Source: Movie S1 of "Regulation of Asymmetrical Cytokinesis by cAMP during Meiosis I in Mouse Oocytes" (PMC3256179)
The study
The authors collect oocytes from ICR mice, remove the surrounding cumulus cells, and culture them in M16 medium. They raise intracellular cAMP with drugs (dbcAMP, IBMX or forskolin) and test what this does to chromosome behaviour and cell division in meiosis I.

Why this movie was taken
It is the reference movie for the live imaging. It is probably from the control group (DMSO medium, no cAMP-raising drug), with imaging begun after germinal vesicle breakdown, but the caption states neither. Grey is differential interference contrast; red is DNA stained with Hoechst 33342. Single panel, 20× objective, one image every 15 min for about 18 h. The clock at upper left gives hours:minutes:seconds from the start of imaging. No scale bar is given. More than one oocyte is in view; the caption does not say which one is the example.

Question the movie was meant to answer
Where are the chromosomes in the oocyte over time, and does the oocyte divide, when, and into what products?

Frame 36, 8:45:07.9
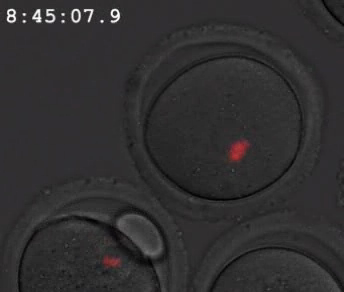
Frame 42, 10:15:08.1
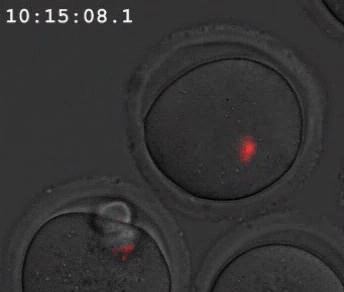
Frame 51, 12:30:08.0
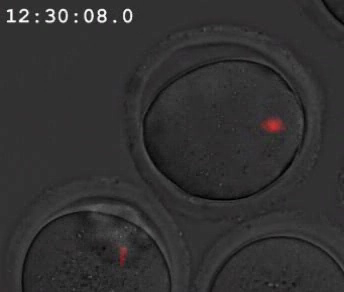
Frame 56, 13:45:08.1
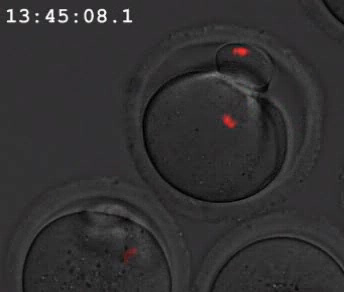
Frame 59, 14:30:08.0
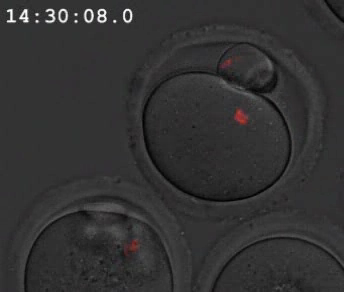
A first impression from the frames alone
The metaphase bar turns from facing the cortex to standing on end as it reaches it, while sweeping round the cell in the same sense. Seen: at 8:45 the bar's broad side faces the nearest cortex. Between 9:45 and 12:45 the bar turns steadily in one rotational sense by about a right angle or more, while its position swings round the cell centre in the same sense by about 50 degrees and moves outward. It ends with its long axis pointing at the cortex. The cell outline and cytoplasmic texture do not turn with it. Inference: if the bar is a plate seen edge-on, the spindle went from roughly radial to roughly tangential as it arrived, the opposite of the simple picture in which a spindle moves pole-first to the cortex. The bar turns more than its change of position alone would require, so it seems to roll as it travels. One-sided cytoplasmic flow or uneven pulling on one pole could do this.

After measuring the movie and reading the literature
Egg's chromosome plate swings end-on before division
In one mouse egg, the chromosome bar turned as it neared the cell's edge until it stood end-on to it, and the DNA first appeared to part along the edge rather than towards it, although a small polar body still formed.

What could not be tested comes first. No spindle marker was imaged, there is one focal plane and one frame per 15 min, so the spindle's direction is inferred from DNA. The measured turn rests on one oocyte, and none of the four other movies repeats it cleanly.

A mouse oocyte discards half its chromosomes into a small polar body after moving its spindle to the edge. The usual picture is pole-first travel, with the chromosome plate broadside to the cortex. Here the plate does something else at the end.

Seen. Between 8:45 and 13:00 the bar turns about 134 degrees counterclockwise, while its position moves 79 degrees round the cell in the same sense and outward. Until about 10:45 the turn only keeps pace with the orbit. Then the bar turns 55-60 degrees more and ends pointing at the cortex. The zona does not rotate and the cytoplasm turns about 5 degrees; planted turns are recovered. The observation is confirmed.

Inferred. If the bar is a plate edge-on, the spindle ended nearly along the cortex. The next frame supports this: two DNA masses lie on an 87-96 degree axis, against 97 predicted. That frame is faint, ring-like and unequal, and the result depends on the threshold. In Movie S4 a sharp plate and its later separation are also about at right angles. I give the tangential spindle 0.75.

Against it. In control Fig S2A the bar is end-on at 9:30, yet the DNA later lies stacked towards the edge. Either an end-on bar does not guarantee separation along the edge, or the spindle turns back during anaphase. Movie S3 ends oblique. The central plate in S4 also turns, by about 50 degrees in the other direction, so turning is not confined to arrival at the cortex. In favour, Fig 5A shows control anaphase masses along the cortex, and Fig S4A a broadside bar later upright, by eye; S4A and S2A are probably one oocyte.

Cause. A counterclockwise vortex appears during the roll and is nearly absent earlier. It could push the spindle or result from its movement; that is untested.

Source and literature. The paper plots only distance to the cortex; the searched text does not mention plate angle. The nearest paper opened, PMC6168559, describes cortical non-perpendicular spindles at anaphase I in untreated oocytes, some dividing very unequally. What may be left is a tracked turn into that position, coupled to an orbit, in one oocyte. Yi 2013 could not be opened. This is a new case of a known kind, of modest interest.

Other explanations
Tilt in depth or change of plate shape with the spindle staying more or less radial: about 0.2. For: single plane, axis ratio only 1.36-1.72, Fig S2A outcome. Against: smooth one-way turn, bar never round, matching frame-54 axis.
Frame 54 is a tilted or disordered ring and not separating DNA: about 0.2 (overlaps the last). Against: polar body and separated DNA one frame later.
Whole-oocyte or stage rotation: below 0.01; zona 0 deg and cytoplasm 5 deg against 134 deg.
Threshold or bleaching artefact: about 0.02.
Pure orbit with a fixed angle to the radius: fits frames 36-44, rejected after that.

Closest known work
Nearest: PMC6168559 (Wei 2018, opened). Most meiosis I spindles are perpendicular at anaphase onset, but untreated oocytes with cortical non-perpendicular spindles are described, nearer the cortex (7.1 against 23.8 um, n=14 and 16), and these can still divide very unequally after protrusion. It also cites an opinion (Elbaz 2010, not opened) that the meiosis I spindle is parallel in metaphase and rotates after anaphase. Left as new: only a tracked pre-anaphase turn coupled to an orbit, in one oocyte.
PMC8448345 (opened): meiosis II rotation from parallel to perpendicular; polarised-cortex flows in late metaphase I. PMC3179692 (opened): meiosis II rotation. PMC6959240 (opened): migration model includes spindle rotation as a variable. PMC3587830 (Yi 2013): could not be opened, so prior description there is not excluded.

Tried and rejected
Whole-cell rotation, orbit alone, threshold artefact. Texture rotation just around the chromosomes is mostly positive but has negative values (-5, -4, -12) and a 129 deg outlier, so unused. Lower-left oocyte: DNA too round before division. S3's cluster turns from 153 to about 215 deg over frames 34-50 with ratio 1.2-1.7, near saturation, and ends oblique. In S4 the central plate also turns, by about 50 deg the other way (122 to 70 deg, frames 30-39), so turning alone is not special to arrival at the cortex. S2 is too dim, S5 defocused. Eight searches.

